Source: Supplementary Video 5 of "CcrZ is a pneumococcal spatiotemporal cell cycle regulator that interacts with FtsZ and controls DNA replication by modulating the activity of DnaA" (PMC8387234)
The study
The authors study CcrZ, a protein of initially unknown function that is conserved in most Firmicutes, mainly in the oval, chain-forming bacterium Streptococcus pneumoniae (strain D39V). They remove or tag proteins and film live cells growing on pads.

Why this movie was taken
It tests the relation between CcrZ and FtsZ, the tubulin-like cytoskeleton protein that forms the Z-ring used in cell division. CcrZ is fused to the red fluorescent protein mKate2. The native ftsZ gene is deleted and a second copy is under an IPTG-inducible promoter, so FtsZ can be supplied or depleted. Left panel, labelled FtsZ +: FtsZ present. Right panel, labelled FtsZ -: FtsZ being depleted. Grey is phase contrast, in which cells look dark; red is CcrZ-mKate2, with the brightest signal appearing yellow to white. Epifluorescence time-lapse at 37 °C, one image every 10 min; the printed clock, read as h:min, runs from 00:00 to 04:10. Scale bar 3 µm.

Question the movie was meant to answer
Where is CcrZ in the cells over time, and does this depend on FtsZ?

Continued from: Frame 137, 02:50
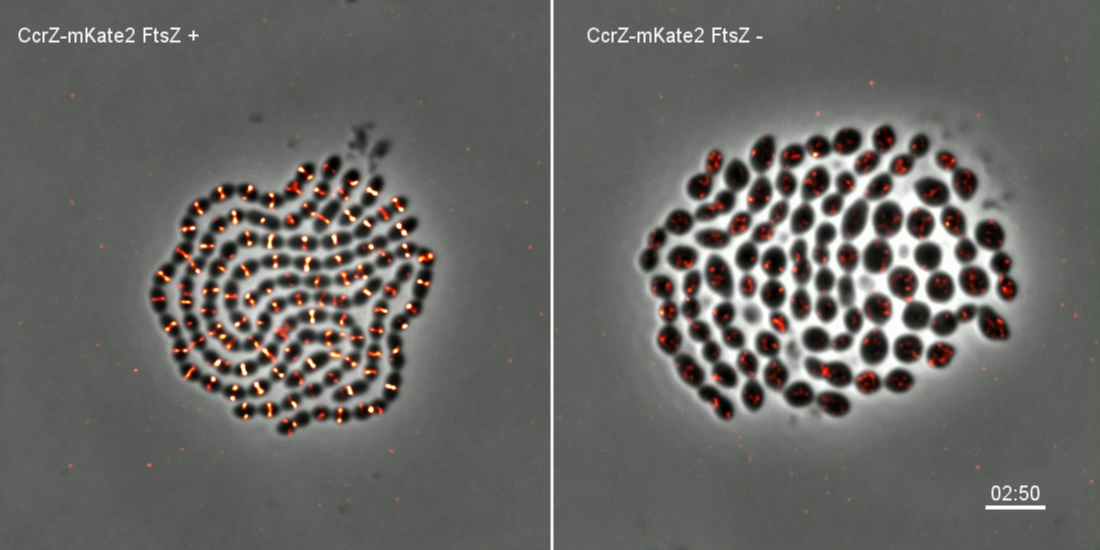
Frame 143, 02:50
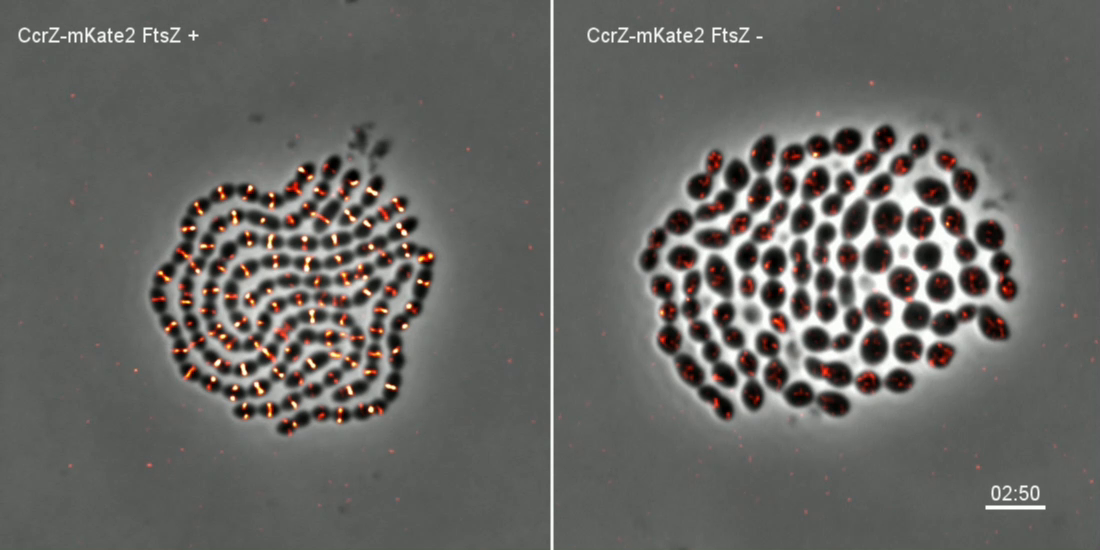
The bacteria are still at 02:50, with cell shapes and CcrZ-mKate2 patterns unchanged, so this held image says nothing about whether the CcrZ specks are mobile or whether lysis is continuing.

It does show that depletion has not erased every trace of CcrZ's preference for constrictions. In one unequal pair near the lower edge, a small cell and a plumper partner are joined at a waist, and a bright CcrZ cluster lies at or beside that junction. This may be a remnant of a stalled division site, held by residual FtsZ or by other division proteins, although chance placement is possible in one pair. Most other waists and cell middles lack such a focus, and many cells instead hold several specks or short streaks. A waist alone therefore seems insufficient to gather CcrZ, which fits a need for an organised Z-ring rather than for constricted membrane.

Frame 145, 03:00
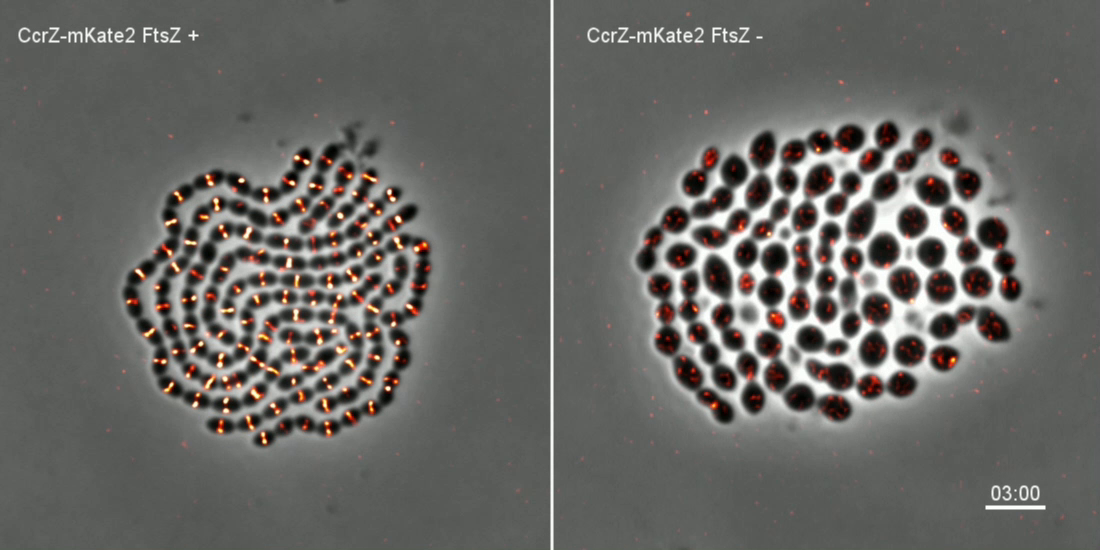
The most swollen FtsZ-depleted cells are now failing. Two large, rounded cells, one nearly free of CcrZ foci at 02:50 and one with only dim specks, are lost by 03:00: the first leaves a pale ghost, the other vanishes from its row. Without a division site, continued growth and turgor probably strain poorly organised wall until it tears, perhaps with help from autolysins. This fits a higher risk for swollen cells, although equally round neighbours survive.

CcrZ-mKate2 is still redistributing as small specks and streaks in the survivors, without forming midcell bands. Yet the unequal pair near the lower edge keeps CcrZ near its waist, and another pair at the lower chain end also holds a bright focus at its junction. Chance is now less likely; a few stalled sites probably retain some division proteins.

The FtsZ-supplied chain keeps spreading, with sharp CcrZ bands across most cells and no evident lysis.

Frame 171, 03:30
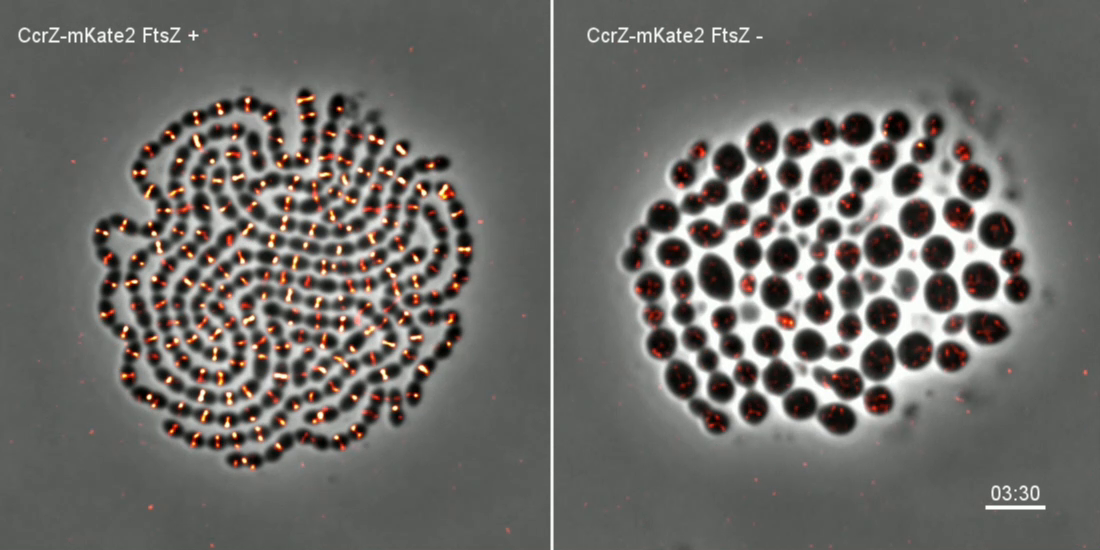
The FtsZ-depleted population is now losing cells steadily while its survivors go on swelling, by roughly 8% in projected area every 10 min. A plump cell near the outer edge and one on the lower rim are lost by 03:10, a large pointed cell and narrow central cells fade to pale remnants by 03:20, and by 03:30 a big sphere becomes a ghost and another large cell is lost near the outer edge. Both swollen and narrow cells fail, so wall weakness probably arises from growth without an organised division site, with stretching only part of the risk. No clear new divisions replace the losses.

CcrZ-mKate2 keeps rearranging as specks and streaks. In the lower chain-end pair the bright junction focus weakens by 03:10, a bright cluster is back beside the junction at 03:20, and it scatters again by 03:30; the unequal pair keeps a focus at or near its waist. Old waists therefore seem to attract CcrZ only intermittently, perhaps through leftover division proteins, and do not anchor it.

The FtsZ-supplied chain keeps dividing and pushes out new loops, with most cells still carrying a CcrZ band at midcell.

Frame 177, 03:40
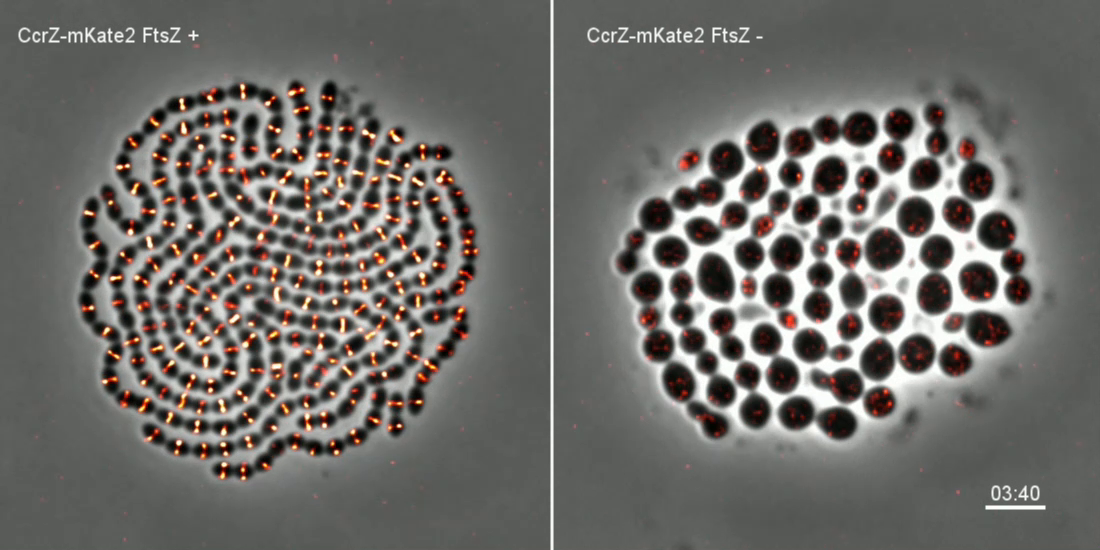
The FtsZ-depleted cells keep growing without dividing while individual cells keep failing. Intact cells, the largest spheres included, gain close to a tenth in projected area over this 10 min, so biosynthesis continues although no clear divisions replace losses. One rounded cell of a pair on the colony rim disappears, leaving a single small, paler cell with patchy CcrZ-mKate2 lying apart from the chain. The sphere that became a ghost by 03:30 shrinks to a small remnant, as expected of an envelope that no longer holds turgor.

A few interior cells are small, less phase-dense and unusually rich in CcrZ signal, and one oval cell takes on this look during the interval. The one followed longest has shrunk steadily since before 02:40 while its neighbours swelled, so its bright patches probably reflect a failing cell that is losing cytoplasm, not restored assembly. Elsewhere CcrZ is mostly in shifting specks, but a bright focus stays at the junction of one rounded pair near the rim, and some signal remains beside the unequal pair's waist, so a few old division sites may still hold CcrZ.

FtsZ-supplied cells keep pushing their chain outward and renewing sharp CcrZ bands at midcell, so the growth conditions alone do not explain the failure.

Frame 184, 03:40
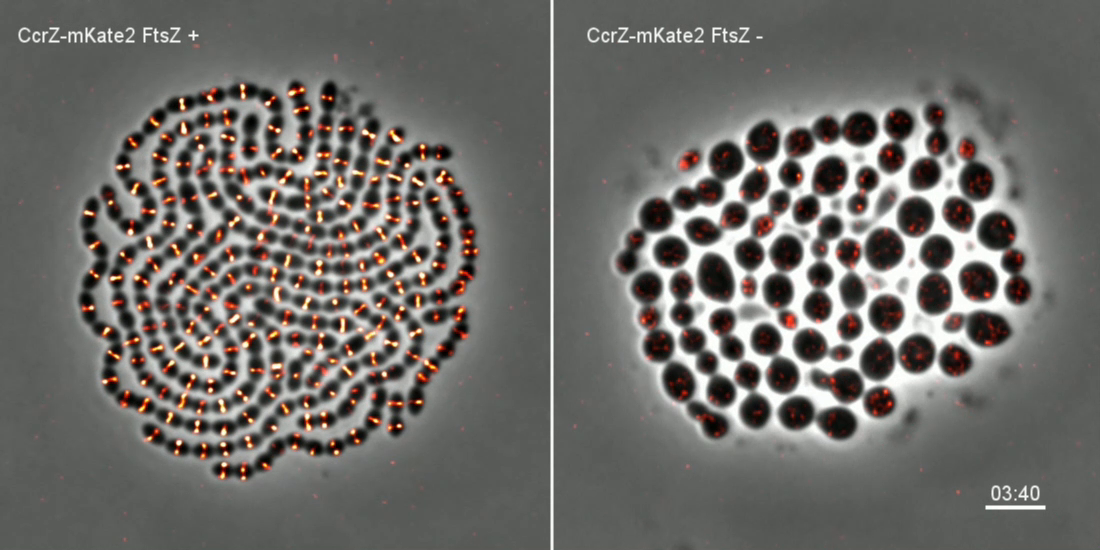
The bacteria are still at 03:40, with cell shapes and CcrZ-mKate2 patterns unchanged, so this held image says nothing about whether the CcrZ specks move or whether lysis continues.

It does show that CcrZ assemblies differ in size among the FtsZ-supplied cells. Some cells carry a wide bar or well-separated spot pair across their full width, while others have a short, compact focus, in places at a narrow waist between siblings. This fits a ring that shrinks with the closing septum, with cells at different stages of division, although focus and tilt also alter apparent length.

The FtsZ-depleted spheres lack any such graded series. Many hold several small specks spread over the cell, and a few have almost none, including some large, phase-dark cells that look intact. CcrZ probably still joins local clusters, but without FtsZ these no longer align into a single ring.

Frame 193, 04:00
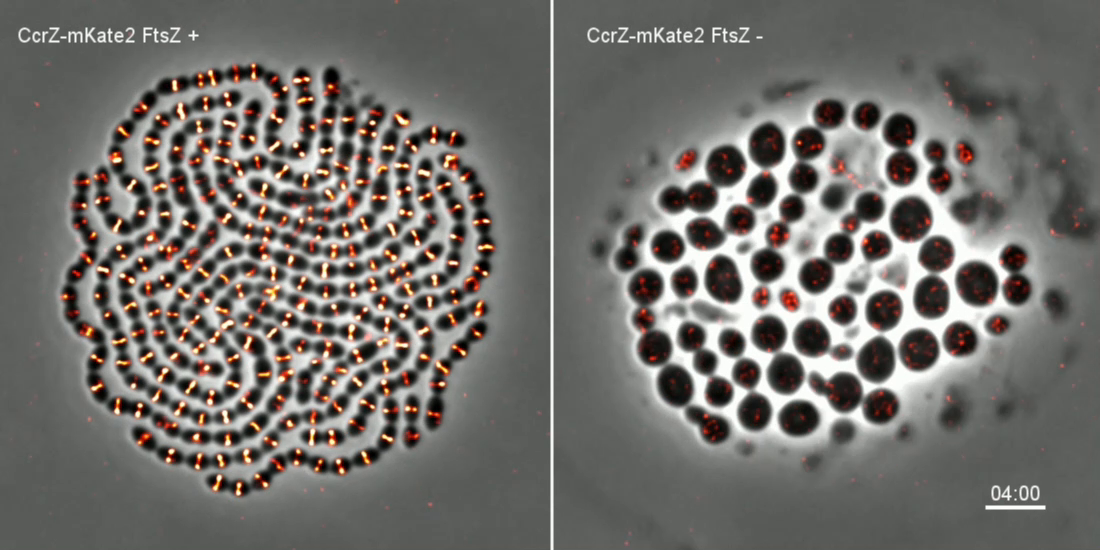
The FtsZ-depleted cells are now lysing in larger numbers. By 03:50 the large pointed cell on the outer edge is a ghost, a lower-rim sphere is lost, and several pale remnants appear inside the chain. By 04:00 three neighbouring swollen cells near the upper outer edge have given way to smeared debris, and a large interior sphere has burst. Grouped failure could mean shared mechanical strain or autolysin released by dying neighbours, though similar age of the defect might suffice.

The burst sphere leaves a pale cloud with a string of CcrZ-mKate2 specks, so some CcrZ probably stays in particles or on membrane fragments after cytoplasm escapes. In intact cells, streaks and a curved arc seen at 03:50 are mostly specks by 04:00, so CcrZ still rearranges without building a stable midcell ring. The small CcrZ-rich interior cells mostly persist, so if they are dying, they do so slowly.

FtsZ-supplied cells keep expanding their chain with sharp midcell bands.

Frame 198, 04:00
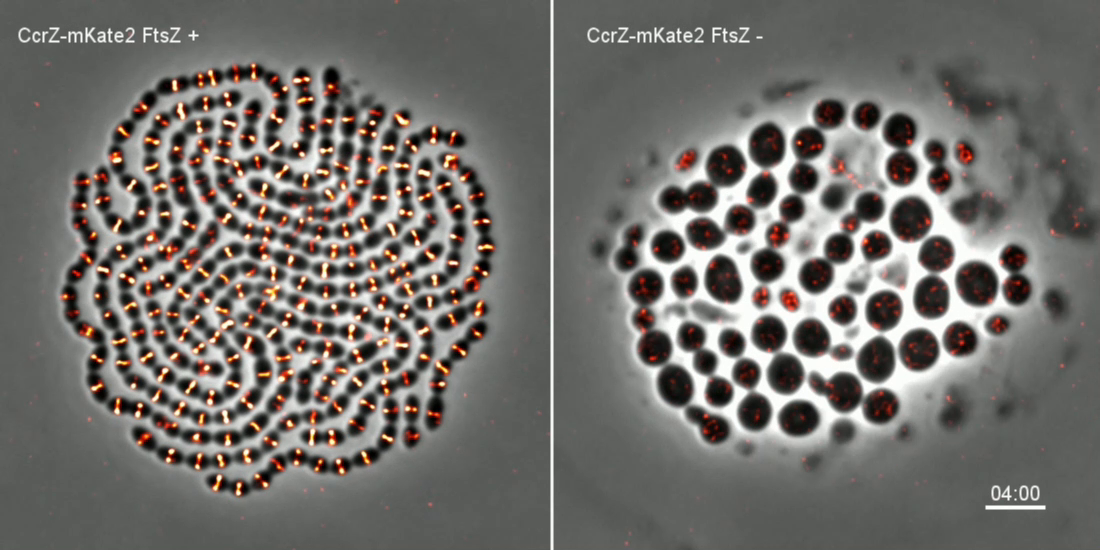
The bacteria are still at 04:00, with cell shapes and CcrZ-mKate2 patterns unchanged, so this held image says nothing about whether the CcrZ specks are mobile or whether lysis is continuing.

It does show that order is not perfect even with FtsZ supplied. Deep in the coiled chain, a few cells, some rather wide or long, carry only dim, patchy CcrZ, while close neighbours have bright bands or spot pairs across their middles. Crowded cells may be tilted or slightly out of focus, but uneven FtsZ expression from the inducible promoter, or CcrZ moving between division sites, could also contribute. My repeated description of sharp bands therefore holds for most cells, not all. In the depleted survivors the pattern is reversed: scattered specks are the rule, in small and large intact cells alike. The difference between the populations thus still supports a need for FtsZ in placing CcrZ, although it cannot show direct binding.

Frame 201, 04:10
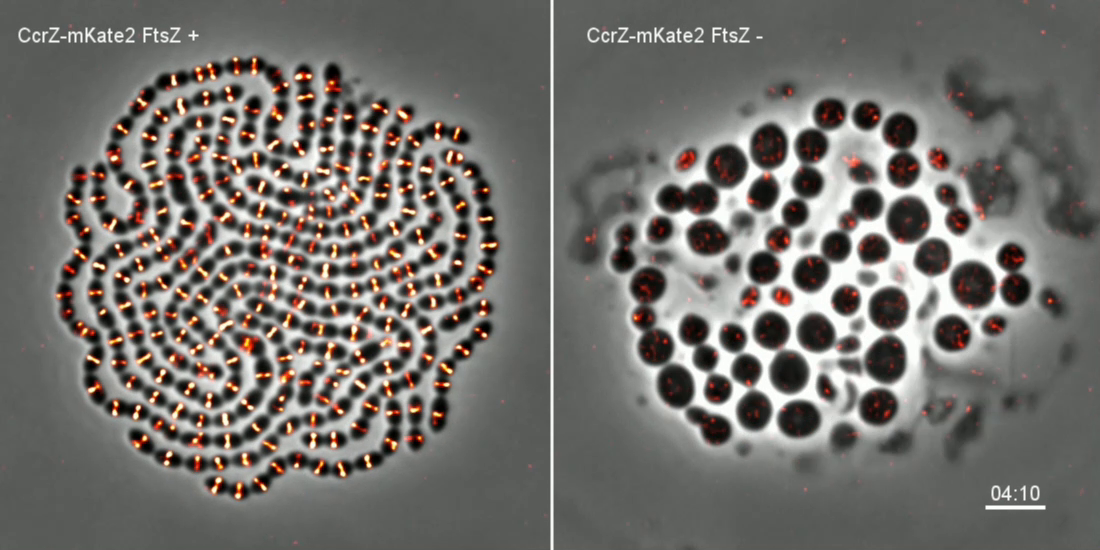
The FtsZ-depleted cells end the movie in a fresh wave of lysis. Two large rounded cells and one partner of a joined pair on the outer side burst within this interval, as does the large oval cell further inside, leaving crescents or debris between intact neighbours. The burst partner's small sibling survives with a CcrZ-mKate2 spot, so joined cells need not fail together. The survivors still enlarge by about a tenth in projected area, so wall and cytoplasm are being made to the end without a division site.

Survivors still carry CcrZ as shifting specks and short arcs, with a focus at a few cell junctions but never a convincing midcell ring, and the small CcrZ-rich cells persist. FtsZ-supplied cells keep extending their coiled chain, mostly with CcrZ bands at midcell. The movie therefore supports CcrZ following the division plane in an FtsZ-dependent way. It cannot tell direct binding from recruitment through other ring proteins, although pneumococcal CcrZ is reported to bind FtsZ (PMC9135335). Because swelling and lysis follow FtsZ loss, they cannot be assigned to CcrZ misplacement.

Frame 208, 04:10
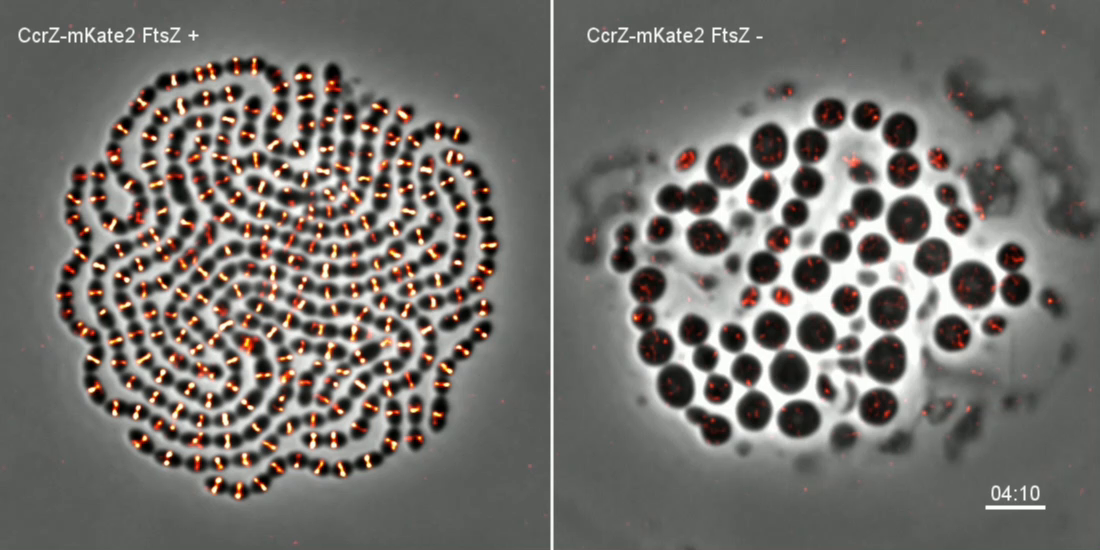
The bacteria are still at 04:10, with cell shapes and CcrZ-mKate2 patterns unchanged, so this held image cannot show whether lysis continues or whether the CcrZ specks move.

It does show how FtsZ-supplied cells may pass CcrZ to the next generation. Near an outer chain end, one cell carries two short CcrZ bars side by side and close together, whereas most cells have a single bar or spot pair at midcell. This looks like one division site splitting into two daughter sites. In other work on pneumococcus, nascent rings of FtsZ, FtsA and EzrA move out from the septum together with MapZ rings, early in division (PMC6386697). CcrZ probably follows FtsZ with some delay: in the study's two-colour movie, late-dividing cells already have much of their FtsZ at both daughter sites while CcrZ is still brightest at the closing septum. One still image cannot show that order here.

The surviving FtsZ-depleted spheres show no such parallel pairs. Their CcrZ specks lie scattered across the cell, as expected if CcrZ can still cluster but has no ring to organise it.

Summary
Pneumococci grow and divide at midcell, where the FtsZ ring organises wall synthesis. At 00:00, CcrZ-mKate2 marks this plane as bands or spot pairs in both populations. Through about 01:00, CcrZ is mostly passed to the daughters' new division planes, probably because the depleted cells still hold inherited FtsZ.

From 01:00 to 01:40, CcrZ in most depleted cells breaks into dim patches and specks, while median cell width is unchanged and many cells are finishing constrictions. From about 02:00 their number levels off near 100, and they swell toward spheres, probably because wall synthesis continues without a midcell focus. Survivors keep gaining about 6–10% in projected area every 10 min to the end. Lysis, first seen at 01:50, recurs from 02:20 and spreads by 04:10. It affects both swollen and narrower cells, so wall failure is not simply a matter of size. Surviving cells keep CcrZ as shifting specks and short arcs, with a focus at some old cell junctions.

FtsZ-supplied cells keep dividing in a coiled chain, mostly with CcrZ bands across midcell.

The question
CcrZ sits at the division plane and moves to new midcells with each generation, and its ordered placement depends on FtsZ. The movie answers this clearly for localisation. The frames at 00:00 show the same midcell pattern in both populations; at 01:40 most depleted cells have lost it, before general swelling; at 02:40 and 03:40 the contrast is population-wide. Between 00:40 and 01:40 the brightest CcrZ level in depleted cells falls by about 40% but the mean per cell area by only about 20%, and supplied cells stay bright, so dispersal explains the change better than bleaching or loss of protein.

The mechanism is answered only partly. FtsZ itself is not visible, so its level in each cell is inferred, and the movie cannot separate direct binding from recruitment through other ring proteins. Pneumococcal CcrZ is reported to bind FtsZ (PMC9135335), which favours a direct link. Late frames are also confounded by swelling and lysis.

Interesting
First, CcrZ remains in specks and short arcs after ordered bands are lost, and its signal at old cell junctions is about 1.6 times that elsewhere along the cell edge. It may cluster by itself, on residual FtsZ fragments or with proteins left at old septa; EzrA stays at septa in FtsZ-depleted pneumococci (PMC8687745). I am confident of the specks, moderately of the junction preference, not of the cause. Two-colour imaging with FtsZ, FtsA or EzrA, with FtsZ immunoblots, would test this.

Second, a few small, less phase-dense depleted cells are rich in CcrZ signal. The best-followed one stands out from about 02:40 to the end and shrinks by half from 01:50 to 03:40 while its neighbours swell. They may be slowly dying cells that lose volume while keeping CcrZ. Confidence is fairly high that they are distinct, moderate for slow death; a membrane-integrity dye and lineage tracking would help.

Third, lysis starts with isolated cells and later strikes neighbours together, notably at 04:00. In liquid culture this lysis needs LytA, whereas rounding and death do not (PMC8687745). Released LytA or shared mechanical strain could spread damage here, but similar depletion age might suffice. Confidence in contagion is low. Filming a *lytA* mutant, well-separated cells and osmotically supported pads would distinguish these.

